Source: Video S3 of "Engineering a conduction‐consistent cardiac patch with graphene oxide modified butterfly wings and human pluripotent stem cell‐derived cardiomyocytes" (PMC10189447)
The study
The authors coat Morpho menelaus wings, which carry parallel nanoridges, with the hydrogel GelMA alone or GelMA mixed with 0.1% graphene oxide (GO, added to raise conductivity). They seed them with cardiomyocytes (hiPSC-CMs) or cardiac progenitors derived from human induced pluripotent stem cells, and test what the substrate does to the cells.

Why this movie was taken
It is the GO-modified wing condition; a companion movie shows the GelMA-only wing. Differentiated hiPSC-CMs (seeded at about day 15) were loaded with the calcium dye rhod2 (red, brighter when intracellular calcium rises) and imaged by confocal microscopy at 561 nm. The methods describe substrates connected to a pacemaker (10 ms, 5 V/cm, 1 Hz). Calcium was traced in three isolated cell clusters, not marked in the frames. Single panel, 70 frames, played at 6× speed; no clock is printed and the frame interval is not stated. Scale bar 100 µm.

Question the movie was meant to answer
How does calcium change over time in separate hiPSC-CM clusters on a GO-modified wing, and how does its timing compare between clusters?

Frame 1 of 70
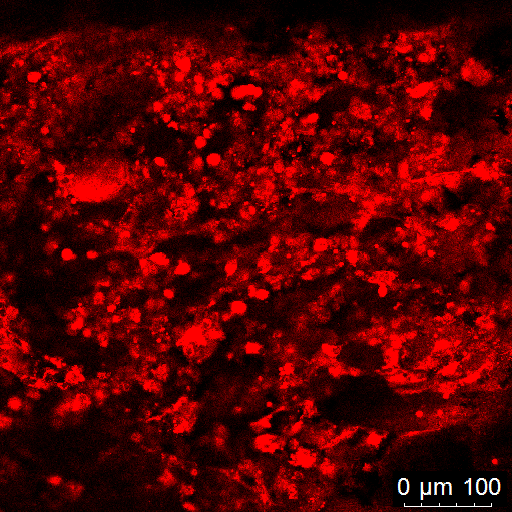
These are human stem cell-derived cardiomyocytes, patchily packed on a wing whose ridges are coated with GelMA and graphene oxide. In cardiomyocytes generally, an action potential opens L-type calcium channels, and the entering calcium triggers further release from the sarcoplasmic reticulum through ryanodine receptors. The rise drives contraction, then SERCA and the sodium-calcium exchanger clear it. Young hiPSC-CMs rely more on surface entry, can fire spontaneously, and share beats through gap junctions. Clusters separated by gaps could therefore each keep their own rhythm, unless pacing, bridging cells or perhaps the conductive substrate brings them into step. The movie tests this by following rhod2 as calcium rises and falls in separate clusters.

At this moment the cells hold very uneven rhod2 signal. Compact aggregates up to roughly 70 µm across are bright, dimmer cell sheets lie between them, and a few thin, elongated cells or processes span neighbouring groups. The many round, saturated bodies about 10–20 µm wide are probably rounded, stressed or dying cells with high resting calcium or heavy dye load. One frame cannot separate a calcium peak from thicker tissue or more dye, so the beat phase is unknown. Only cells that brighten and dim repeatedly will reveal active calcium cycling, and saturated ones may hide it.

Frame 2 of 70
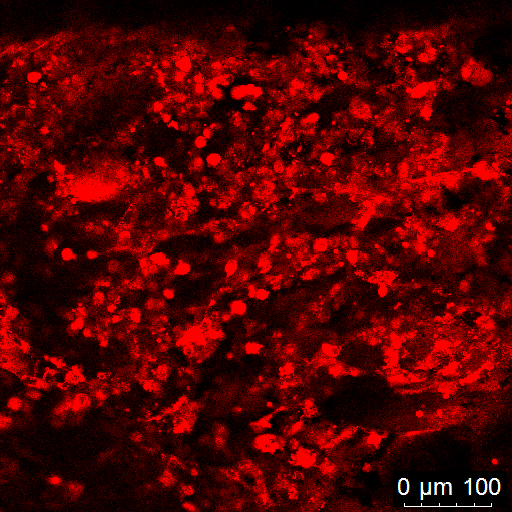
The cells are probably finishing a calcium transient that began before recording. Diffuse rhod2 signal falls together in many separate groups: by about 6% in the upper central sheet, the far-left upper cells and the spread cells below the large left-hand aggregate, and by about 3% in that aggregate's unsaturated dome. A shared fall fits SERCA and the sodium-calcium exchanger clearing calcium at the same time. The groups keep their positions while they dim, so tissue sliding out of the thin confocal plane is the weaker explanation, but one interval cannot yet establish a beat.

The cells in the lower part of the field, including the curved lower-right cluster, hold their signal, so they are not sharing this fall. The round, saturated bodies and the elongated bridge between groups hardly change either. For the bodies, this fits the suggestion of stressed or overloaded cells that are not cycling calcium, although clipping could hide modest transients. No cluster flashes on its own and no wave crosses the tissue, so the relative onset of the clusters is still unknown.

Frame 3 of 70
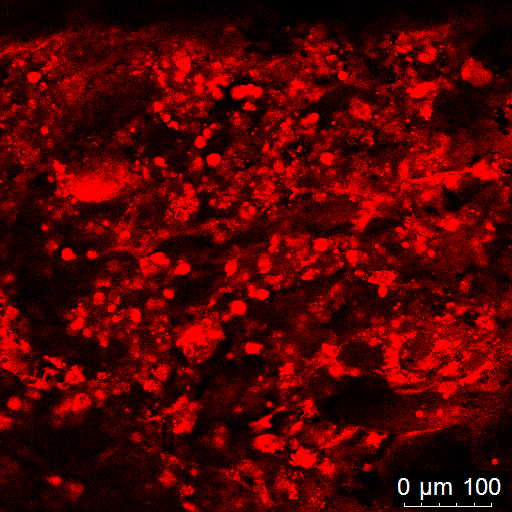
The responding cells are settling to their resting calcium level. Diffuse rhod2 signal in most sheets falls a little further, by roughly 1-2% in the upper central sheet and below the large left-hand aggregate, much less than in the last interval. A fast fall followed by a slow tail is what calcium clearance by SERCA and the sodium-calcium exchanger would produce, and it strengthens the suggestion that several groups were coming down from one shared peak.

The large left-hand aggregate and the rounded aggregate below the centre keep their size and outline, within the scan noise. The tissue is therefore probably relaxed, with no movement that needs contraction to explain it. The saturated round bodies stay put and unchanged, so they still give no sign of calcium cycling. No cluster fires a new transient while the others rest. That is compatible with a common rhythm, but without a rise to follow this fall, neither rhythm nor timing between clusters is resolved.

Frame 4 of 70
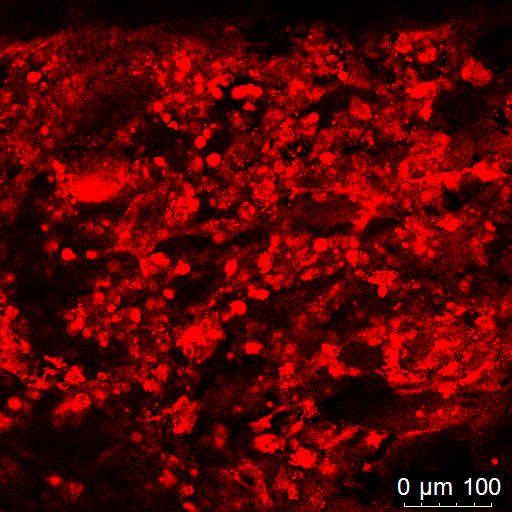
Many separate cell groups fire a calcium transient within this one frame. Diffuse rhod2 signal jumps by about 15-20% in the upper central sheet, the sheet left of the right-hand elongated process, the spread cells below the large left-hand aggregate and the far-left upper cells, and by about 5% in that aggregate's unsaturated dome. Going from rest to near peak in one frame fits L-type calcium entry triggering ryanodine-receptor release, with both outpacing clearance.

The cell-poor gaps stay as dark as before or brighten slightly, and almost no tissue dims while its neighbours brighten. Cells sliding through the optical section would give paired bright and dark changes, so a real calcium rise is the better reading; any sideways movement is below about a micrometre. Contraction in depth is not excluded.

The curved lower-right cluster, the rounded aggregate below the centre and the lowest cells do not respond, and the saturated round bodies cannot show it. The responding groups rise within one frame, so they are probably electrically coupled or driven by the same stimulus, but one event cannot tell which.

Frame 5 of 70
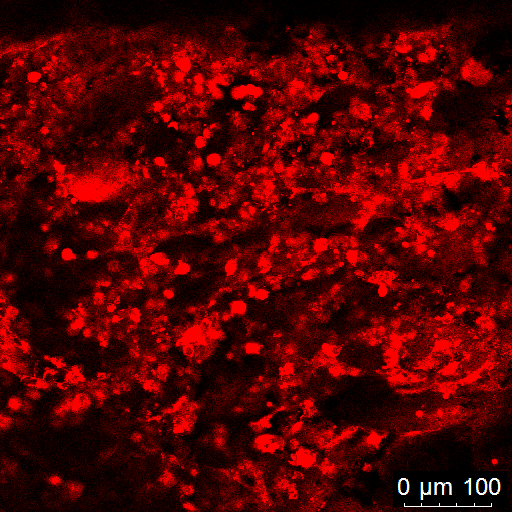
The groups that fired together now recover together. Only about a quarter to a half of their rhod2 rise remains one frame after the peak, in the upper central sheet, the sheet left of the right-hand elongated process, the spread cells below the large left-hand aggregate and the far-left upper cells. The unsaturated dome of that aggregate also falls, having lost most of its small rise. The saturated round bodies and the rounded aggregate below the centre stay in place and keep their outline, so dimming favours calcium clearance by SERCA and the sodium-calcium exchanger over cells moving out of the optical section.

From rest, through a rise within one frame, to most of the fall within the next, this is one resolved transient with a faster rise than decay. In cardiomyocytes generally, release is quick and reuptake slower, so the shape fits a beat. The curved lower-right cluster and the lowest cells again show nothing, which suggests they are quiet, uncoupled or not cardiomyocytes instead of out of phase. One full transient shows shared timing to within about a frame, but a repeat is needed to call it rhythm.

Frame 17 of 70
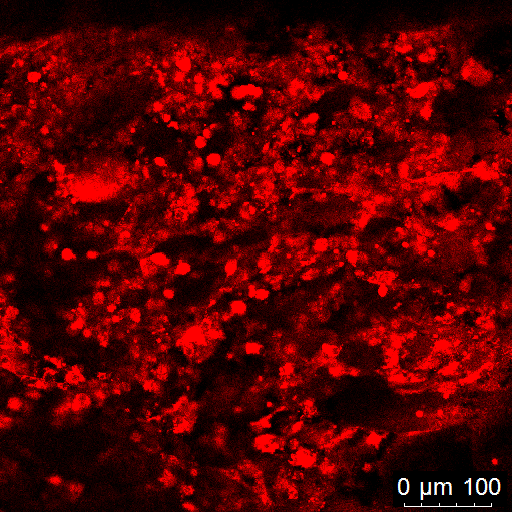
The tissue beats regularly. Since the last note the responding groups have fired three more calcium transients, peaking about every four frames, near frames 8, 12 and 16, and each time they return to rest within two frames of the peak. Frame 17 falls just after the third peak, so the upper sheets are still slightly above rest. The repeats show release and reuptake keeping pace, with no build-up of resting calcium.

The upper cells seem to skip frames 12 and 16 and brighten one frame later, while cells lower in the tissue reach full height. Because the confocal draws each frame line by line, this is best read as beats starting partway through the frame. The boundary between unfired and fired cells turns that into a fine clock. It lies higher on the right than on the left in both beats, so right-hand cells probably lead left-hand ones by about a tenth of a frame across half a millimetre, as a spreading wave would.

The curved lower-right cluster, the lowest cells and the saturated round bodies still show no transient. Cells remain anchored.

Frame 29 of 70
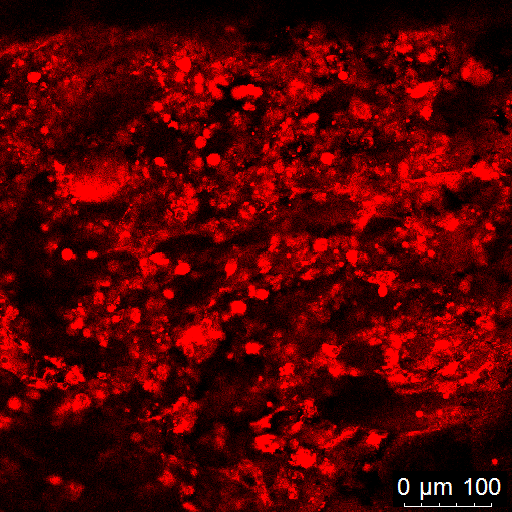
The shared calcium rhythm continues without a missed beat, with transients peaking at frames 20, 24 and 28. The sheets around the right-hand elongated process, the upper central sheet, the spread cells below the large left-hand aggregate and the far-left upper cells all rise in the same frames and fall together. Frame 29 is therefore the decay of a beat, with about a third of the rise left, instead of a dim resting state. The signal at rest is almost unchanged, so dye loss through bleaching is slight.

At frame 20 the uppermost cells are again caught before they fire; by frame 24 the whole responding area is fully lit. The beat has shifted slightly earlier relative to the frame, so the interval is close to four frames but not perfectly constant. The uppermost left-hand cells again lag the right-hand ones, supporting a small spread delay.

The unsaturated dome of the large left-hand aggregate takes part with a small rise. The aggregate below the centre keeps one outline throughout, so it gives no sign of being deformed by beating. The curved lower-right cluster stays quiet.

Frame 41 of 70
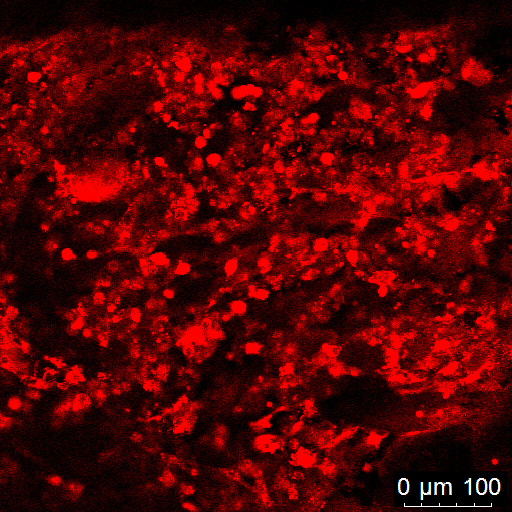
Separate cell groups keep firing as one, with calcium transients at frames 32, 36 and 40. Frame 41 catches the decay of the third, when roughly a quarter of the rise remains in the sheets around the right-hand elongated process and in the upper central sheet. The swing is large compared with the noise: the sheets rise by 10-20% over rest on every beat and nothing rises between beats. L-type entry and ryanodine-receptor release followed by SERCA and exchanger clearance explain it best.

The fluctuation is shared, not local. The far-left upper cells, the spread cells below the large left-hand aggregate and that aggregate's unsaturated dome all peak in the same frames as the right-hand sheets. The curved lower-right cluster does not, and its signal stays flat to within about half a percent, so it is either quiet or electrically separate. The saturated round bodies may hide transients through clipping.

Signal and layout show no lasting loss, which argues against strong bleaching, detachment or progressive calcium overload. Common timing fits pacing or coupling; this movie cannot yet separate them.

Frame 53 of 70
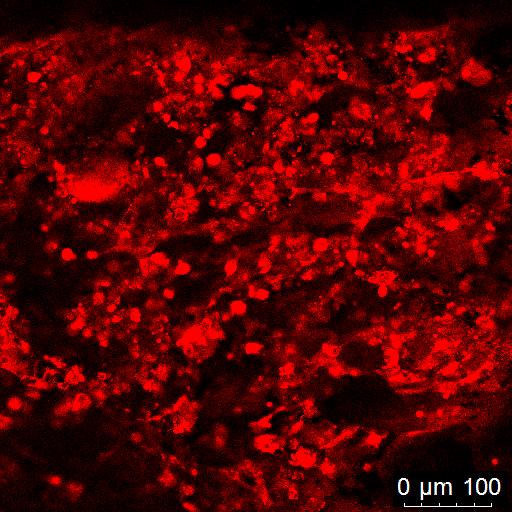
The tissue fires three more shared calcium transients, at frames 44, 48 and 52, and frame 53 shows their clearance phase. Sheets around the right-hand elongated process, the upper central sheet and the left-hand groups go up in the same frame each time and come back to the same resting level. Calcium release and removal are therefore balanced beat after beat, with no sign of overload, rundown or loss of attachment.

Peak height is almost the same from beat to beat in each of these groups, so no alternation between strong and weak beats is visible. Such alternation would suggest that the sarcoplasmic reticulum cannot refill in time, so its absence fits a rate these cells can follow. The rise is completed within a frame, too fast here to give true kinetics.

The large left-hand aggregate's unsaturated dome still takes part weakly, while its saturated core and the round bodies remain nearly constant, which may reflect clipping instead of quiescence. The curved lower-right cluster and the lowest cells stay silent. No effect of graphene oxide can be inferred from this wing alone.

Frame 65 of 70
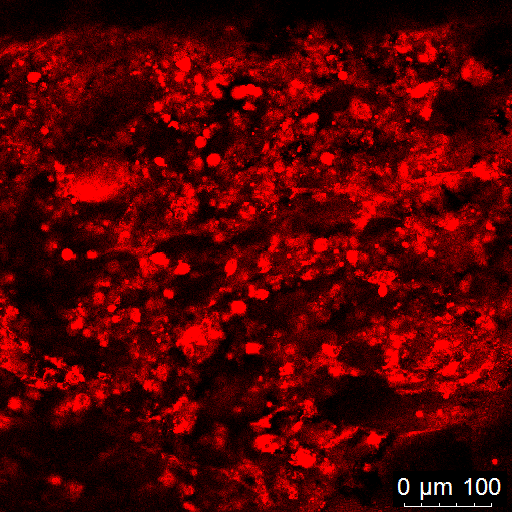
The shared rhythm continues, with calcium transients at frames 56, 60 and 64, and frame 65 lies in the clearance phase of the last one. Right-hand sheets, the upper central sheet and the left-hand groups again peak in the same frames. In the groups lower in the responding area, peaks look smaller at frames 60 and 64 and less signal remains one frame later. Cells there are drawn later in each frame, so beats starting earlier relative to the frame would explain this without a weaker release; some real decline is not excluded.

Two small sites in the upper right cluster, about 60 µm apart, change differently. Over frames 57 to about 61 each gains steady rhod2 signal, one by more than half and the other by about a third, and stays bright through the following beats. Cells there may be taking up calcium they cannot clear, or may have shifted into the optical section together.

The curved lower-right cluster remains quiet and the saturated bodies show no clear transient. The cells stay attached, with no general calcium loading. Pacing, coupling and any graphene oxide effect remain unseparated.

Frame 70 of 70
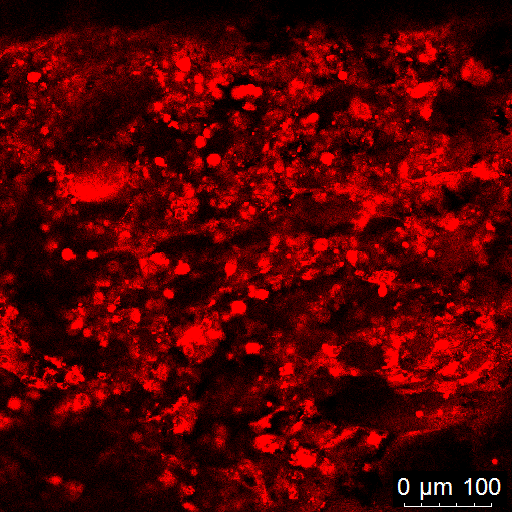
The cells pass through one more shared calcium transient, peaking at frame 68, and by frame 70 they are back at rest. The sheets around the right-hand elongated process and to its left fade over about two frames, rise within one, then lose most of the gain in the next. The upper central sheet, the far-left upper cells and the spread cells below the large left-hand aggregate do the same in the same frames. The rise is quicker than the fall, as expected if release outruns SERCA and exchanger clearance.

The dimness of the left-hand sheets at the end is this resting phase, not a loss of calcium handling. The curved lower-right cluster simply stays at its steady level, as it has throughout. The two sites in the upper right cluster that brightened earlier are still bright, so that change outlasts several beats.

The saturated bodies and anchored cells persist to the end, with no sign of general overload or detachment. The movie therefore ends with separate groups beating together, which shows shared timing but not whether pacing, coupling or graphene oxide causes it.

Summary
Human stem cell-derived cardiomyocytes on this wing cycle calcium together in a regular rhythm. Separate groups in the upper two thirds of the field, from the far-left cells to the sheets around the right-hand elongated process, peak about every four frames, from frame 4 to frame 68, making 17 beats with none missed. Most sheets rise 10-20% within one frame, keep roughly a third of that one frame later and reach rest by the next. In such cells an action potential admits calcium through L-type channels, the sarcoplasmic reticulum adds more, and SERCA helps to clear it [PMC3069979].

Almost no tissue dims while its neighbours brighten, and sideways movement is below about a micrometre, so the signal mainly reports calcium and not contraction. Frames 5, 17, 29, 41, 53 and 65 all fall just after a peak, so the tissue looks similar in them. The curved lower-right cluster and the lowest cells never show a transient. Cells stay anchored through frame 70, and resting signal falls by less than 1%, without general overload or rundown.

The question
Largely answered for timing. Separate responding clusters rise and fall in the same beats. In beats caught mid-frame (12, 16 and 20), the boundary between unfired and fired cells suggests that right-hand cells lead left-hand ones by about a tenth of a frame across half a millimetre, assuming the lines of a frame are drawn evenly through its interval. On the GelMA-only wing, clusters in the companion movie brighten at irregular intervals of their own, mostly out of step. That contrast fits better synchrony with graphene oxide, but the companion field is sparser and shown at lower magnification, there is one movie of each, and pacing is not shown. Denser cell bridges could also explain it. The three traced clusters are not marked, and without the frame interval no rate in hertz follows; faster beats could be aliased.

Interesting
1. The right-to-left lag may be a conducted wave. If the cells were following the 1 Hz pacemaker, a frame would last about 0.25 s and the speed would be about 2 cm/s, within the 1.4 to over 10 cm/s reported in hiPSC-CM chips [PMC13628578]. Confidence is moderate in the lag, low in the speed; fast line scans with a pacing record would test it. Upper-sheet peaks look weak at frames 12 and 16 for the same reason: those cells were drawn before they fired, so this is not weaker release.

2. Two sites in the upper right cluster, about 60 µm apart, brighten over frames 57 to 61 and stay brighter while the beat continues. Cells could be accumulating calcium, or shifting into focus together. Confidence is high that the change is real, low on cause; z-stacks with a calcium-insensitive dye would tell.

3. Silent cells lie beside beating ones. The curved lower-right cluster stays flat to within about half a percent, and persistently bright round bodies show no clear transient, though clipping could hide theirs. They may be non-cardiomyocytes, damaged or uncoupled. Confidence is high for the cluster's silence, moderate for the bodies. Viability dye, troponin and connexin-43 staining, and lower-gain imaging would test this.

